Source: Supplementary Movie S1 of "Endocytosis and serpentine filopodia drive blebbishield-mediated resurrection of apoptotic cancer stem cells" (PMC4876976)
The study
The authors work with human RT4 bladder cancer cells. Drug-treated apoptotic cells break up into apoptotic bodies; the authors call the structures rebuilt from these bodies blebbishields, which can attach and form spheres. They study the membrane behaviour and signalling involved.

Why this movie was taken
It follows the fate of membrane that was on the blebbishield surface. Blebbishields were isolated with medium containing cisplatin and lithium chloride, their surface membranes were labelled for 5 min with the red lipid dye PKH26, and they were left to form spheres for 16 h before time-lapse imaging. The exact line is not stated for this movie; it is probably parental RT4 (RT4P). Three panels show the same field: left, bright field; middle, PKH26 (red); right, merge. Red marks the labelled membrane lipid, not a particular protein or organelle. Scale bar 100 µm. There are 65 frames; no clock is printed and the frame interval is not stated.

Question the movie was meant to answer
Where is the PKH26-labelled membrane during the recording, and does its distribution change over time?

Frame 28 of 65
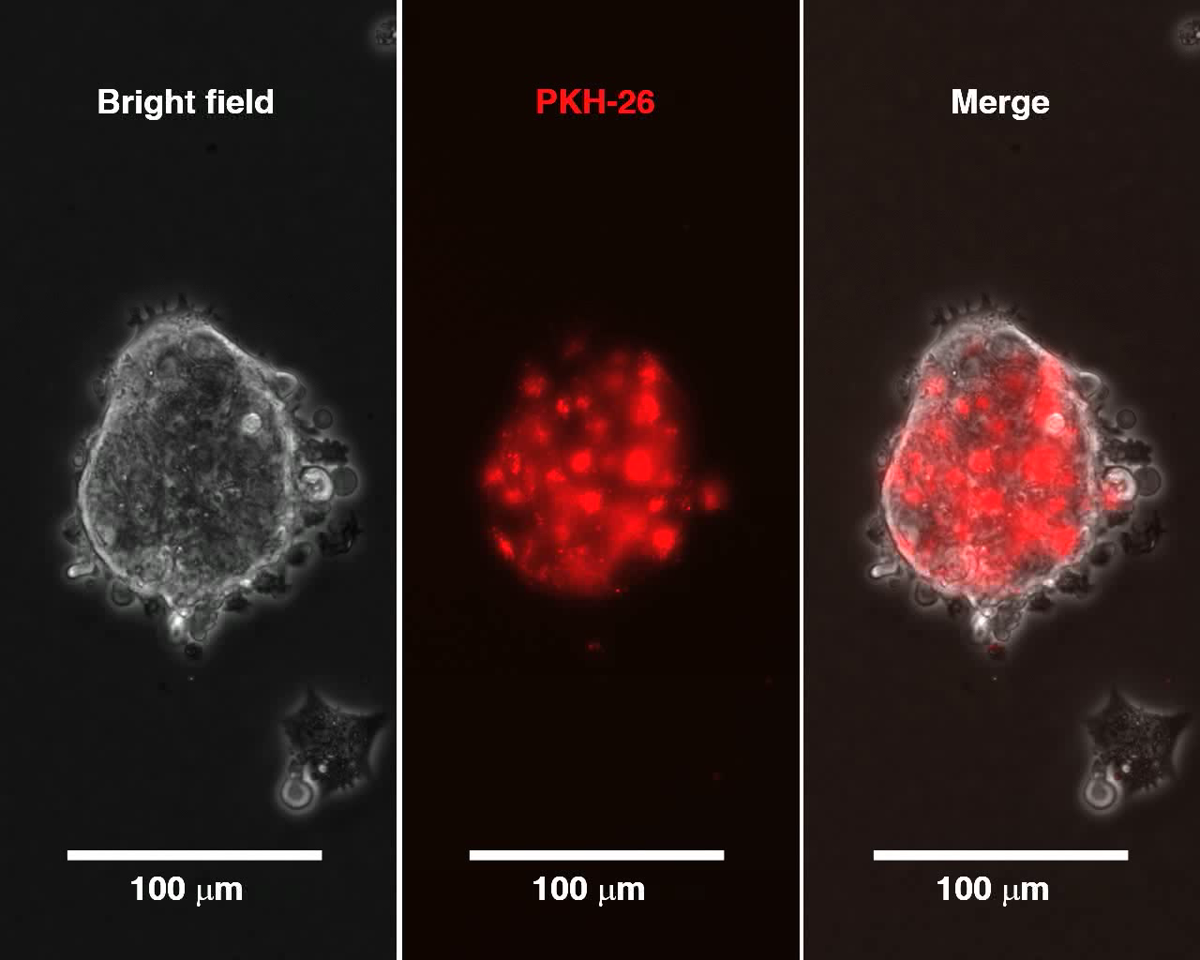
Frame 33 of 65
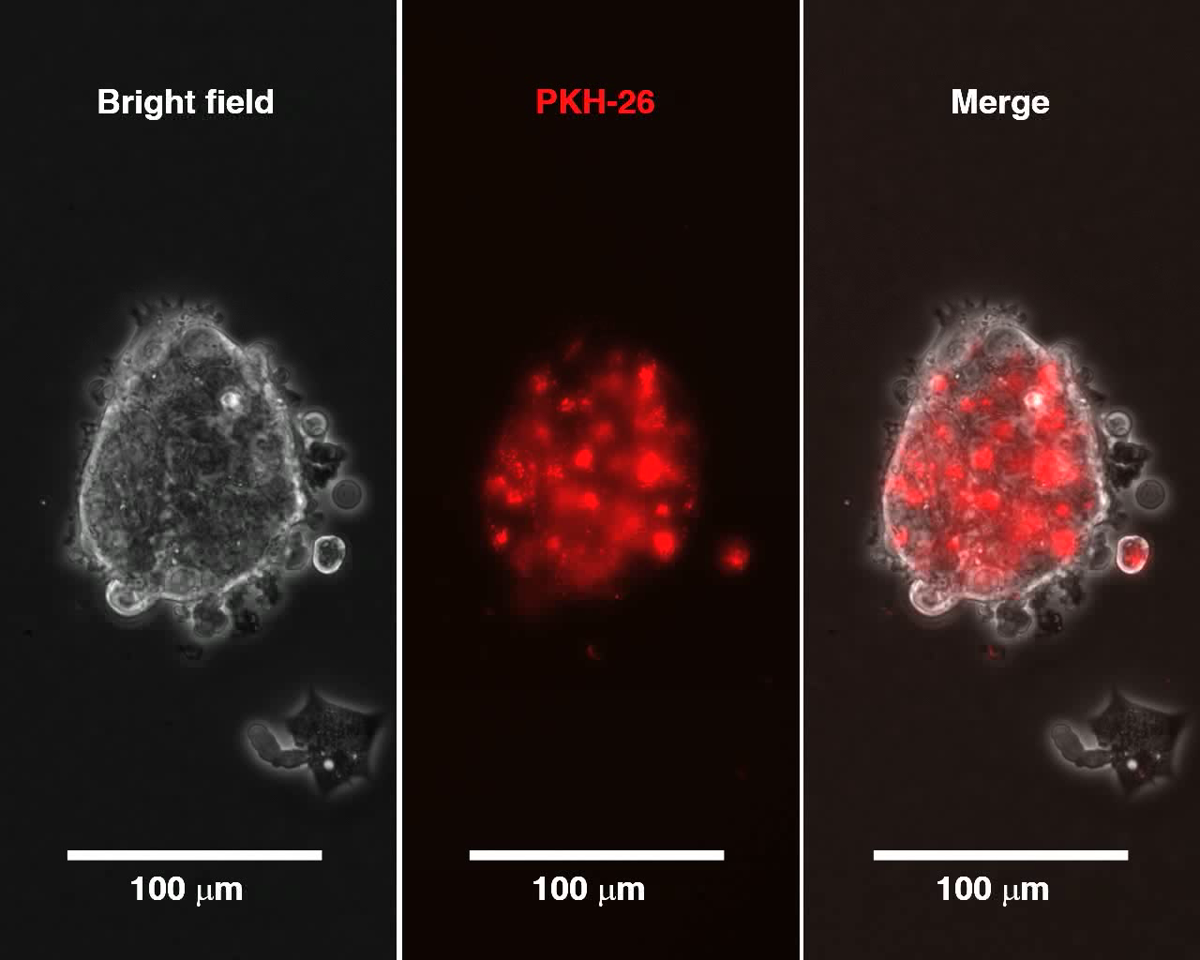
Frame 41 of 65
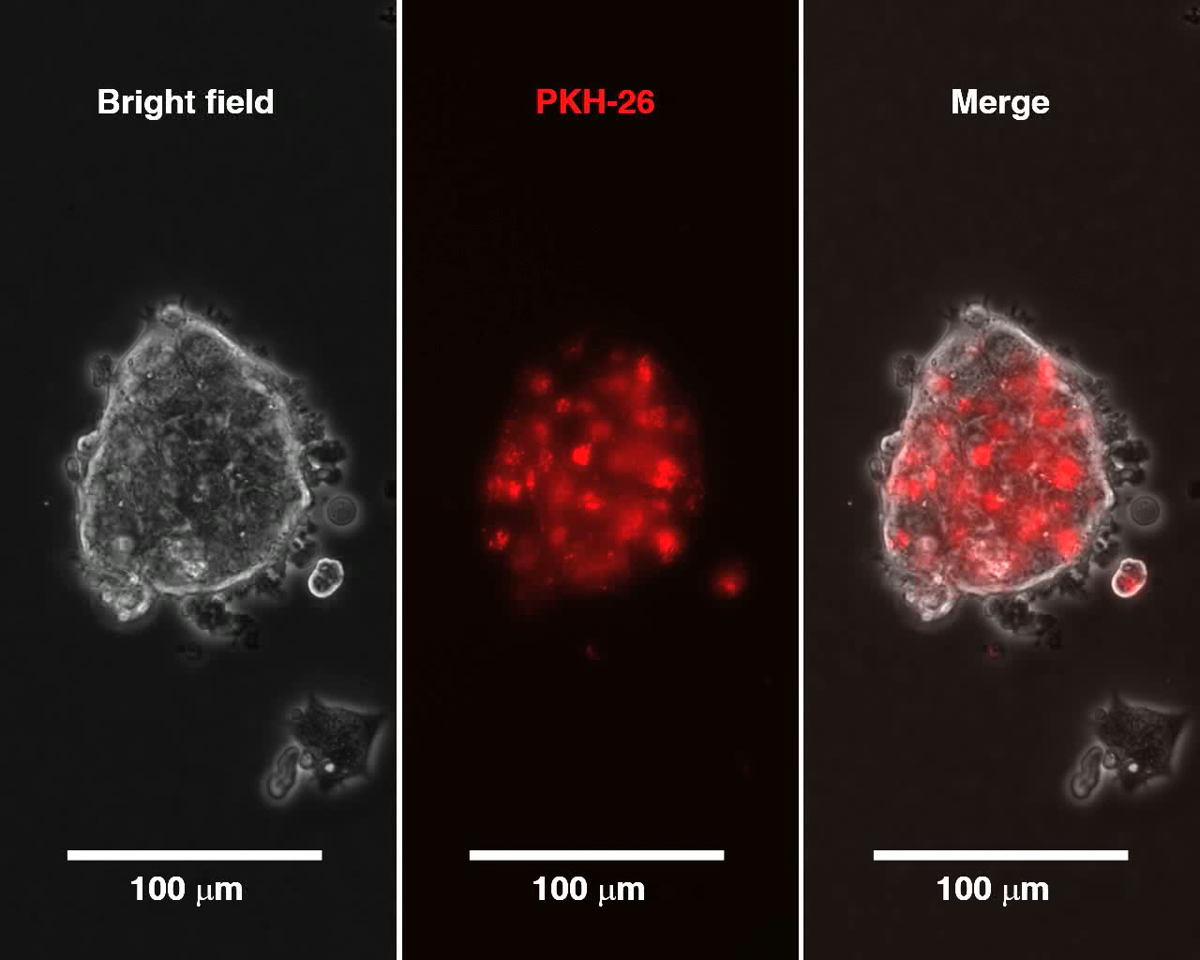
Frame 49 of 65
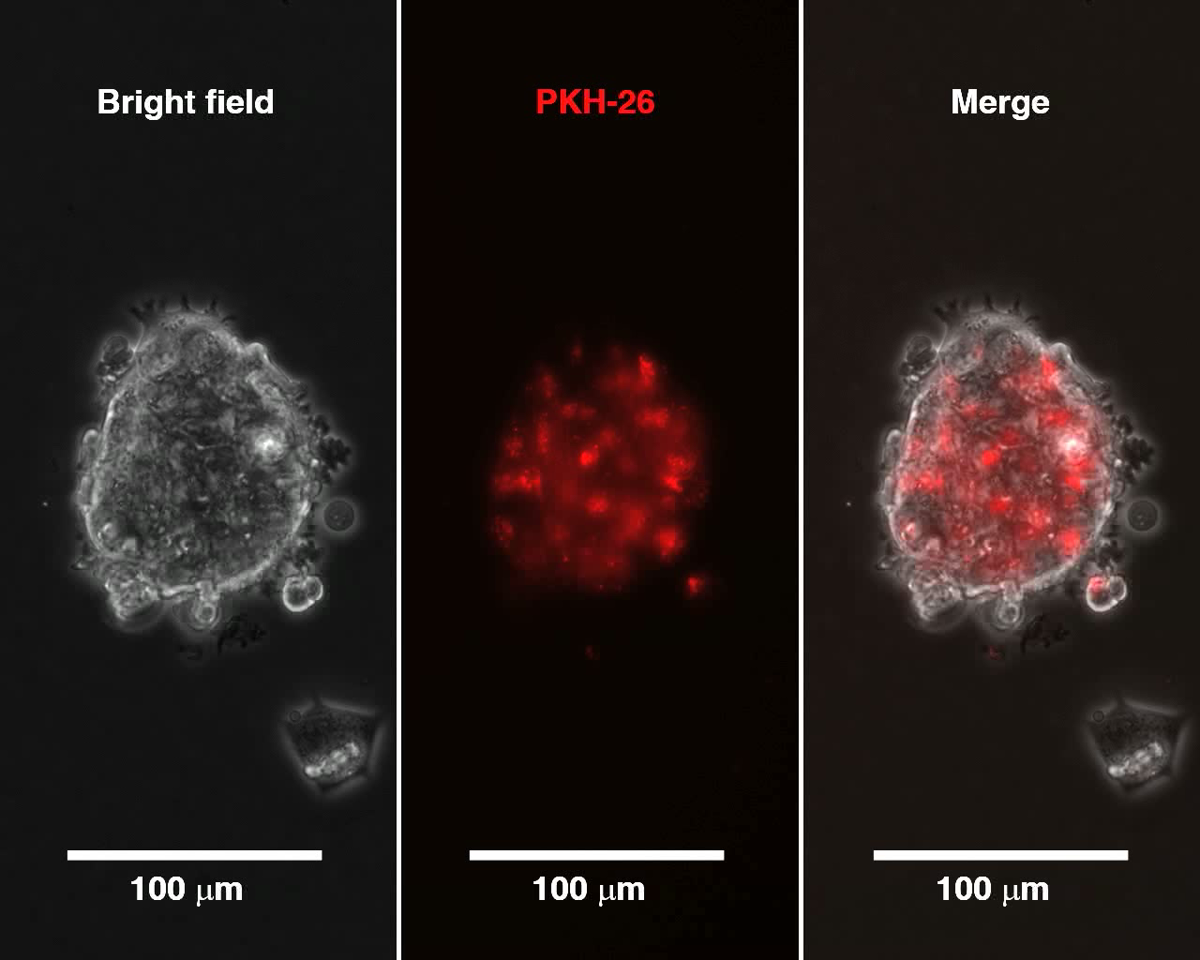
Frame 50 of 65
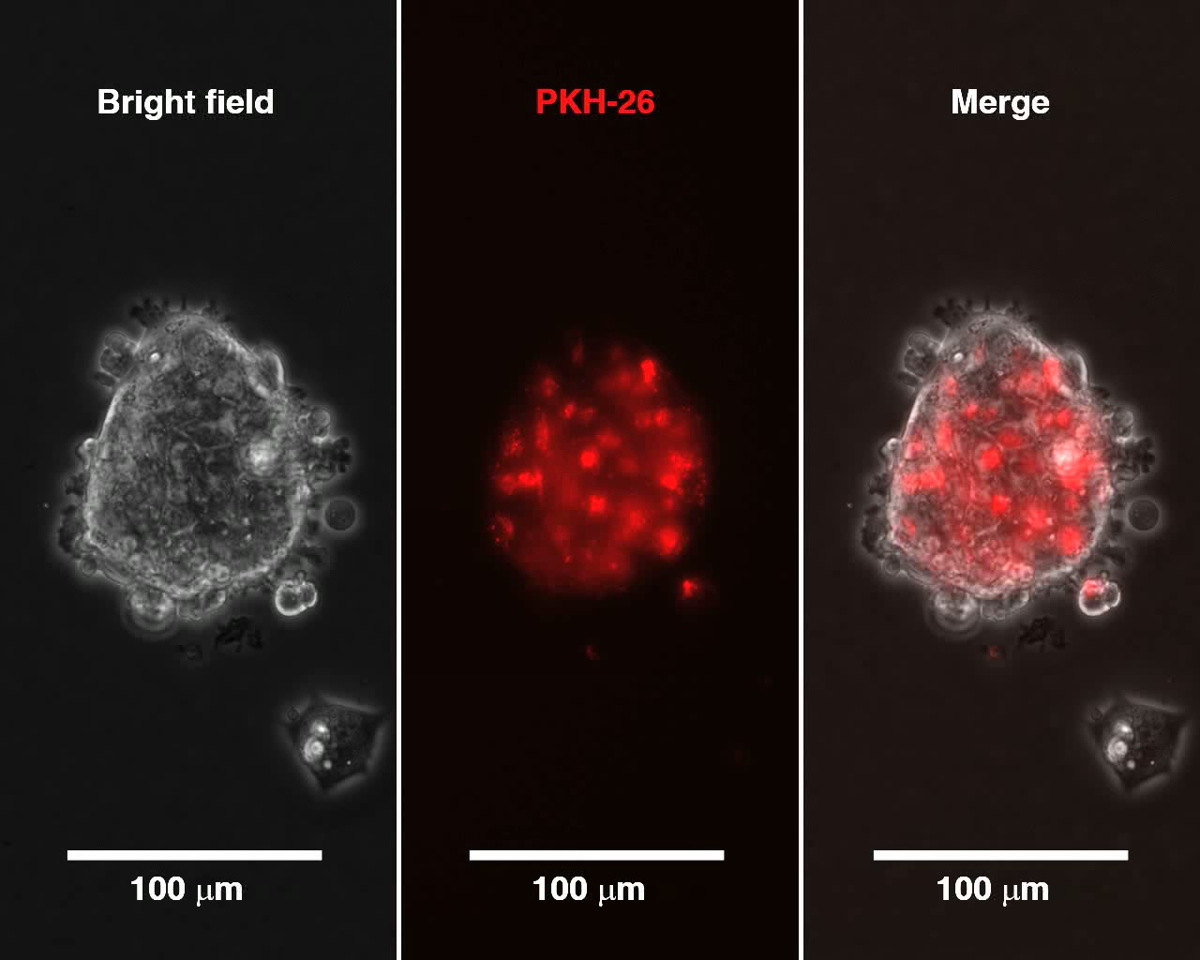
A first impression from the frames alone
First labelled body leaves the flank, returns close to it, and keeps PKH26 in one lobe while the other stays clear. Frames: a labelled round body bulges out by 30, stands clear by 32-33, lies beyond the margin through 41, then is closer by 48-50. From about 48 it has two or more lobes, with PKH26 in the lobe nearest the sphere to the end. Inference: the return suggests an unresolved elastic tether or active movement, and the stable polarity suggests a labelled vesicle pool retained by cytoskeleton while a clear bleb inflates opposite. That looks more like an organised, living body than inert debris.

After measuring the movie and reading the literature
Shed cell fragment turns, then resettles near sphere
In one movie, one dye-carrying round body pushed out of a cancer-cell sphere lingered at its edge, turned until its dyed part faced the sphere, formed a dye-poor bulge and ended about 3-5 micrometres closer, which rolling, sticking and blebbing of a shed cell could explain without a tether or purposeful movement.

What could not be tested comes first: nothing here resolves a thin tether, marks dying cells or vesicles, or gives depth. The event is one body in one movie, so cause and mechanism remain inference.

The first reader's observation holds. A round, bright, PKH26-carrying body, about 16 µm long, stands clear of the flank by frames 31-33. By eye it was already at the edge from about 13-16. It then moves about 18° around the sphere and ends 3-5 µm nearer: 65.6 to 61.0 µm from the sphere's dye centroid, and 20.7 to 17.6 µm from its dye edge. One smooth bubble beside it makes a similar sideways drift but barely moves inward. Drift explains the sideways part, not the approach. The sphere's fringe and small beads touch the body from 47-49. The approach starts slightly before that, which counts against contact alone and leaves room for a thread too thin to see.

A dye-poor lobe buds out from about 41 and the dye stays in the larger part, as a cap facing the sphere. That facing is not original. It was at least 65° off inward in 11 of 11 outlined frames up to 43, and inward within 50° in 21 of 21 frames from 45. The dye direction turned about 140° between 41 and 45, with one odd frame at 44. Colour compression and saturation limit finer mapping.

A second labelled body was also expelled. Its dye changed side over frames 57-60 but did not settle toward the sphere. So changing dye position is 2 of 2, sphere-facing settling only 1 of 2, and no inward return was obvious in the second. In Movie S4 one body floats in, lodges by a sphere rim and later appears displaced. Lodging therefore does not require an attachment left from exit.

The best account is a shed, probably dying cell or fragment with internalised dye that turns, blebs and sticks. The source figures show off-centre internal PKH26 and filopodia between apoptotic bodies, mostly early-stage. The text uses this movie only for vesicle movement and does not describe the event. Known apoptotic disassembly and blebbing cover its parts. Persistent inward-facing dye after contact is compatible with simple adhesion. It does not show an organised, living unit or an elastic tether. What remains new is a single description.

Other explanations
1. Elastic membrane tether, 12%. Needed test: tether imaging or cutting; cannot be run. For: inward shift starts before clear contact; beads at 47-49; filopodia tie apoptotic bodies in the source SEM (Fig. 2). Against: no strand seen in 31-41; movement mostly around the sphere.
2. Active polarised movement, 4%. Needed test: actin/organelle markers; none. For: changing lobes, dye facing inward 21 of 21 frames after 45. Against: dye faced away or sideways in 11 of 11 outlined frames before; second body does not settle dye-inward (1 of 2).
3. Two touching bodies, one labelled, 4%. Needed test: 3D; none. Against: one continuous outline to 40 and the lobe buds gradually at 41-47.
4. Drift or sphere rotation only, 3%. Against: one bubble and sphere spots do not match; stage drift not independently controlled because the debris template failed, although sphere-relative distances are unaffected.
5. Imaging artefact, 2%: exit, approach and lobes are visible in bright field; only fine dye mapping is affected.

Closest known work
Nearest opened: PMC4876976 (source). Same: PKH26-labelled spheres, off-centre internal dye, filopodia between apoptotic bodies. Left as new: only the description of one shed body whose dye turns toward the sphere as it resettles.
PMC4490561 (opened): apoptotic monocytes, beaded strings shed bodies, nuclear DNA excluded, mitochondria and acidic organelles sporadic. Same: string precedent and uneven contents; differs: small beads, no return, and not found in the epithelial cells tested.
PMC3989058 (opened): pressure-driven blebs; fits the clear lobe; passages read do not show vesicle exclusion.
PMC4979437 (opened): same group, secondary necrosis; no shed body in passages read.
PMC12401683 (opened): apoptotic bodies can later lyse; no return.
PMC7810754 (abstract only): apoptotic extrusion from epithelium by neighbour actin; not a sphere.
No paper describing re-docking of a PKH-labelled shed body turned up in 8 searches.

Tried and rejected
First automatic dye and outline tracks locked onto spots inside the sphere and were discarded; the track used hand-read seeds plus outlines with overlays checked, and fixed-radius measures. Bright-field gap-to-rim is unreliable because the sphere mask merges with the fringe. Direct 41-to-65 sphere rotation (correlation 0.37, at search limit) rejected. Debris template (cc 0.47-0.83 away from its own reference) rejected as drift control. Outlines at 61-64 include fringe. Withdrawn: 'flips end over end' and 'not stable' as a blanket statement. Not done: second body's distance over time, lobe-by-lobe dye intensity.

